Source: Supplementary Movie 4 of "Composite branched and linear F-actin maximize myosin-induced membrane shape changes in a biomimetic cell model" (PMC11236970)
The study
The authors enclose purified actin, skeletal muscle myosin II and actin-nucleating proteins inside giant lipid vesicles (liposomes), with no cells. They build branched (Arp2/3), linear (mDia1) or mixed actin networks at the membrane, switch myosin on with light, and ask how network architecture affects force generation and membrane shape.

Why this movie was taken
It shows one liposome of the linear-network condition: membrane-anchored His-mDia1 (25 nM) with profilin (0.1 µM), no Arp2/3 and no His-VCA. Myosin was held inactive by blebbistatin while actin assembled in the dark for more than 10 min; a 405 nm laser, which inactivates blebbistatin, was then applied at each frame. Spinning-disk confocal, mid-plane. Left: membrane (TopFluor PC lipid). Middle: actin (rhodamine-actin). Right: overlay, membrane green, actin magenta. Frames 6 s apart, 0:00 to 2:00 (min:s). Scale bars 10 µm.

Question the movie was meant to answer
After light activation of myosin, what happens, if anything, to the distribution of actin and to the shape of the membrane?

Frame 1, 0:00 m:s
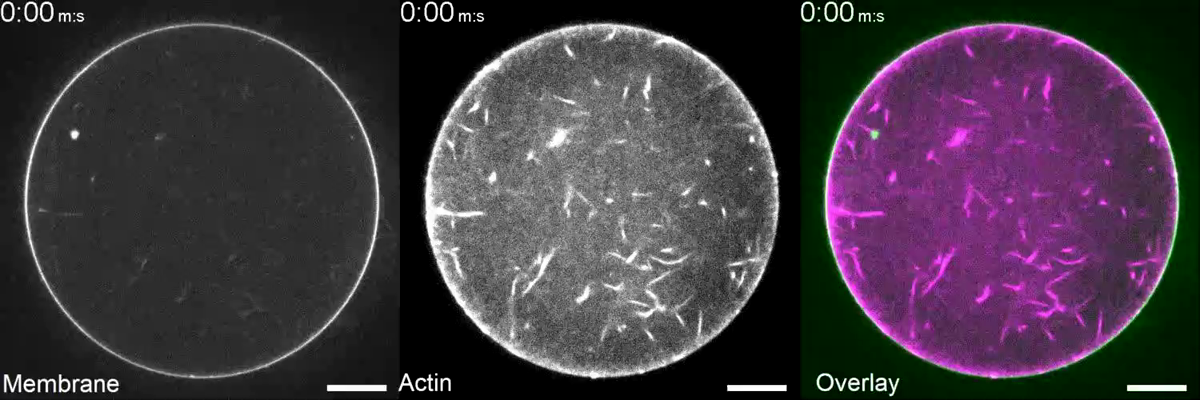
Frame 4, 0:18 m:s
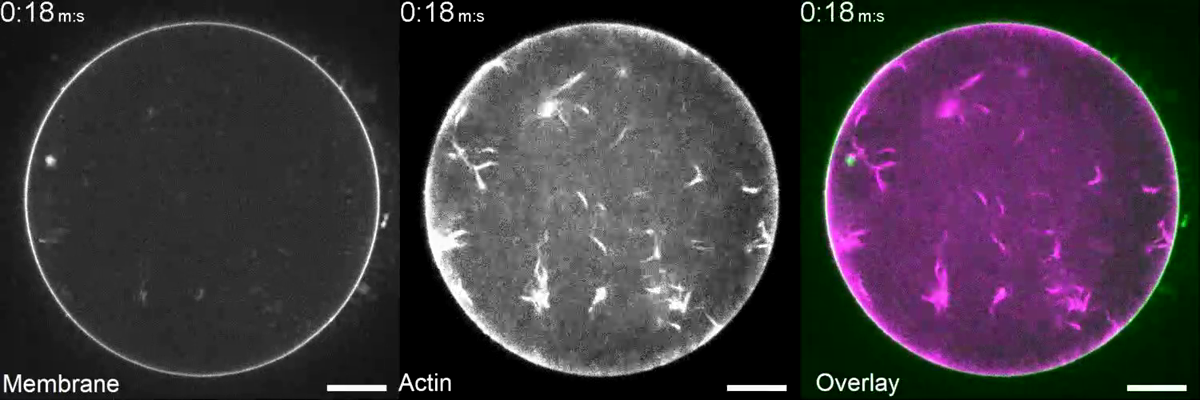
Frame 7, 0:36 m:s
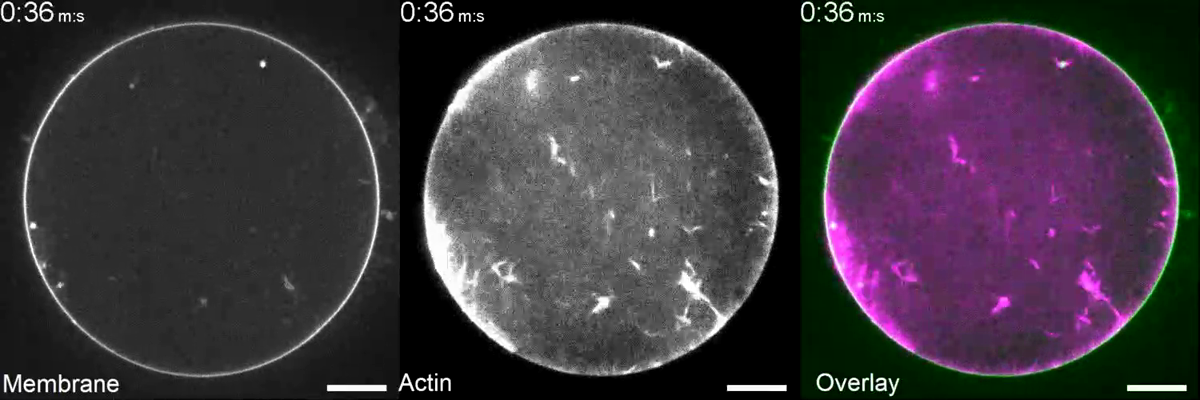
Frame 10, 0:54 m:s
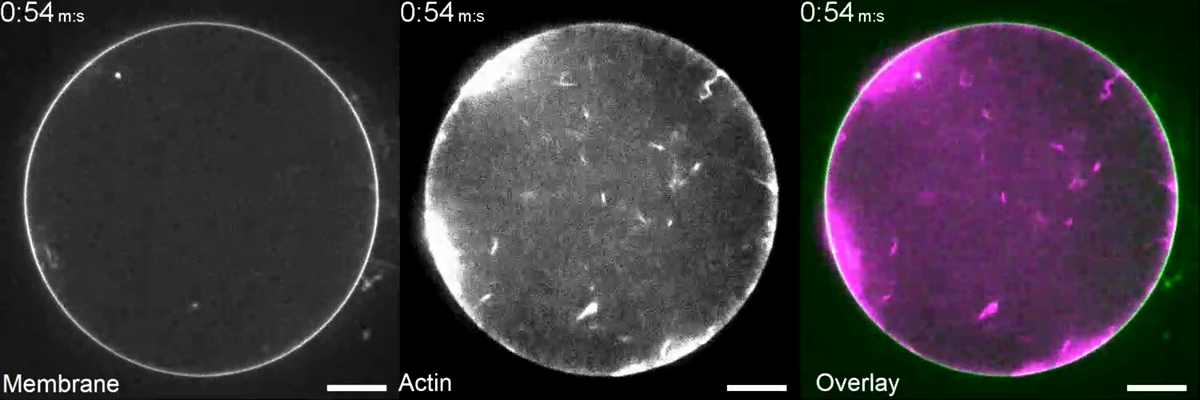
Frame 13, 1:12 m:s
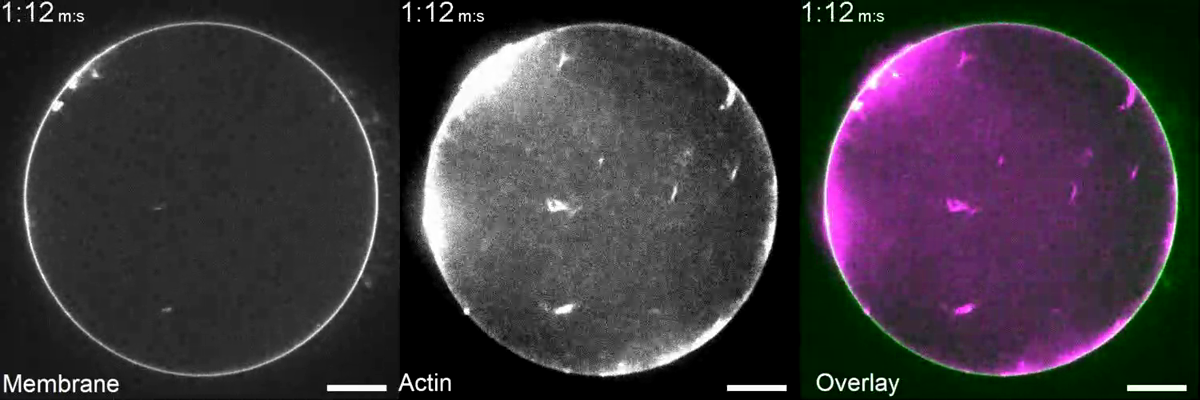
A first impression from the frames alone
A lipid body sits at the hub where actin bundles converge. Seen: one bright lipid spot lies beside separate short bundles at 0:00-0:06, and at 0:12-0:18 it sits at or very near the meeting point of a branched-looking bundle cluster while both shift toward the membrane. My notes record lipid within the upper luminal cluster (to 0:54) and within the late joining cluster (2:00), so it is not unique. Inference: internal vesicles may carry the same anchoring lipids, bind His-mDia1 and act as mobile nucleation and barbed-end gathering centres, so clusters could be organised by lipid bodies and not by myosin alone. The notes treated lipid as passive cargo.

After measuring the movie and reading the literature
Lipid speck briefly meets actin bundles, then parts
In one artificial vesicle, a single bright lipid speck sits where several actin bundles meet in 2 of the 5 frames in which it can be followed and is clear of them by the last, while 33 of 35 actin cluster sightings in the first 42 seconds have no bright lipid, so it looks more like passing cargo than an organiser.

First, what could not be tested: whether the lipid carries mDia1, whether it touches the bundles in three dimensions, and what moves either. mDia1 and myosin are unlabelled and there is one optical plane.

What is seen is one lipid body in one liposome. It reaches 252-255 in the membrane channel at 0:00-0:18, while saturated actin elsewhere adds a median of only 5-17 grey levels, and actin beneath it is ordinary at 0:24. It moves 1.4-2.6 um per frame to 0:18 and nears the membrane.

The hub description holds in 2 of 5 frames. At 0:06-0:12 three then four arms surround it and it lies on filament. At 0:18 it is beside the branched cluster, and at 0:24 it is 1.7 um from any filament, with the cluster remnant above it. Local actin exceeds rotated positions (p=0.017, 0.012), but arm number does not (p=0.171, 0.125), without correction for picking this object.

The wider claim, that lipid bodies organise clusters, is not supported. Of 35 detections of branched or long clusters in the first eight frames, 2 include bright lipid, both this body. Of 21 bright lipid detections, 67% have raised actin and none has raised arm number; the late ones lie in saturated asters, which weakens that zero.

Some results go the other way. Faint membrane-channel spots do sit at many-armed places more than chance (24% of 63), though their signal follows actin pixel by pixel, so bleed-through and lipid-coated bundles are not separated. In S5, the other mDia1 movie, a compact spot stays within 4 px (0.7 um) of an actin blob that gains four arms by 0:24. Its membrane signal, up to 151, exceeds that of late aster cores, which favours true lipid there. That makes 1 ambiguous repeat in 5 movies opened. By eye, S1 shows lipid specks without hubs, and S6 and S7 show clusters without bright luminal lipid; these are other network conditions.

The simplest account is lipid debris meeting bundles in passing (about 0.65), with mere overlap next. Ni-NTA lipid in the mix makes formin on debris possible, but that is inference.

Source Fig. 2f shows the spot at 0 min without comment; the passages read leave open whether formin travels to asters. Figures 1, 3, 4 and 5 and the supplementary figure images were not viewed. The source is the only paper opened; related work on inclusions moved by actomyosin was read as abstracts. What remains new is a brief coincidence in one liposome, of low interest until labelled mDia1 and Ni-free internal vesicles are compared.

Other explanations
1) The body carries Ni-NTA lipid, binds His-mDia1 and gathers barbed ends (first reader). About 0.14. FOR: lipid mix has 6.5% DGS-NTA(Ni); node at 0:06-0:12; S5 spot. AGAINST: separation by 0:24; 33 of 35 cluster detections without bright lipid. The deciding tests, labelled mDia1 and Ni-free internal vesicles, cannot be run on these movies.
2) Overlap in one optical plane without contact. About 0.18. FOR: arms p=0.125; spot defocuses at 0:24. AGAINST: low p for local actin. Needs z-stacks.
3) Bleed-through or misregistration of this spot. About 0.03. AGAINST: actin under it is ordinary at 0:24 and saturated actin gives far less membrane signal. It remains a live explanation for the faint signal in other clusters.

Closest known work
Nearest paper opened: PMC11236970, the source (text in part, Fig. 2). Same: this liposome, the asters, the visible spot at 0 min. Left as new: only the transient coincidence at 0:06-0:12 in one liposome. Abstracts only, not opened: PMC9669029 (mDia1 and Arp2/3 networks with tracked myosin; no lipid body mentioned); PMC7295813 (actomyosin positions nucleus-like clusters in droplets: an inclusion moved by contraction, different system); PMC7173961 (positioning of the contraction centre in extract droplets); PMC10037683 (FMNL2 polymerises actin on vesicles in cells: the proposed mechanism, in cells); PMC5614989 (search-capture-pull with formin and myosin in vitro). Searches showed no report of lipid debris as an aster hub in such vesicles; absence rests on titles and abstracts.

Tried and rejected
Optical-flow test of convergence on the spot: gave no significant inward motion (p 0.36, 0.57, 0.66, 0.96), but was rejected as unreliable because null SD was 13-72 px; evidence neither way. A check failed on an import and was replaced by a check. Bleed regression cannot go past actin saturation; in S5 late aster cores give median 26, maximum 44 grey levels at 2:00, against a maximum of 151 in the actin core at 0:18, which favours real lipid in the S5 hub and so goes against my reading, though true actin brightness is unknown. S5 clusters without a lipid spot were not counted. S1: column order and absence of nucleators were not confirmed, so it shows only specks without hubs, by eye.

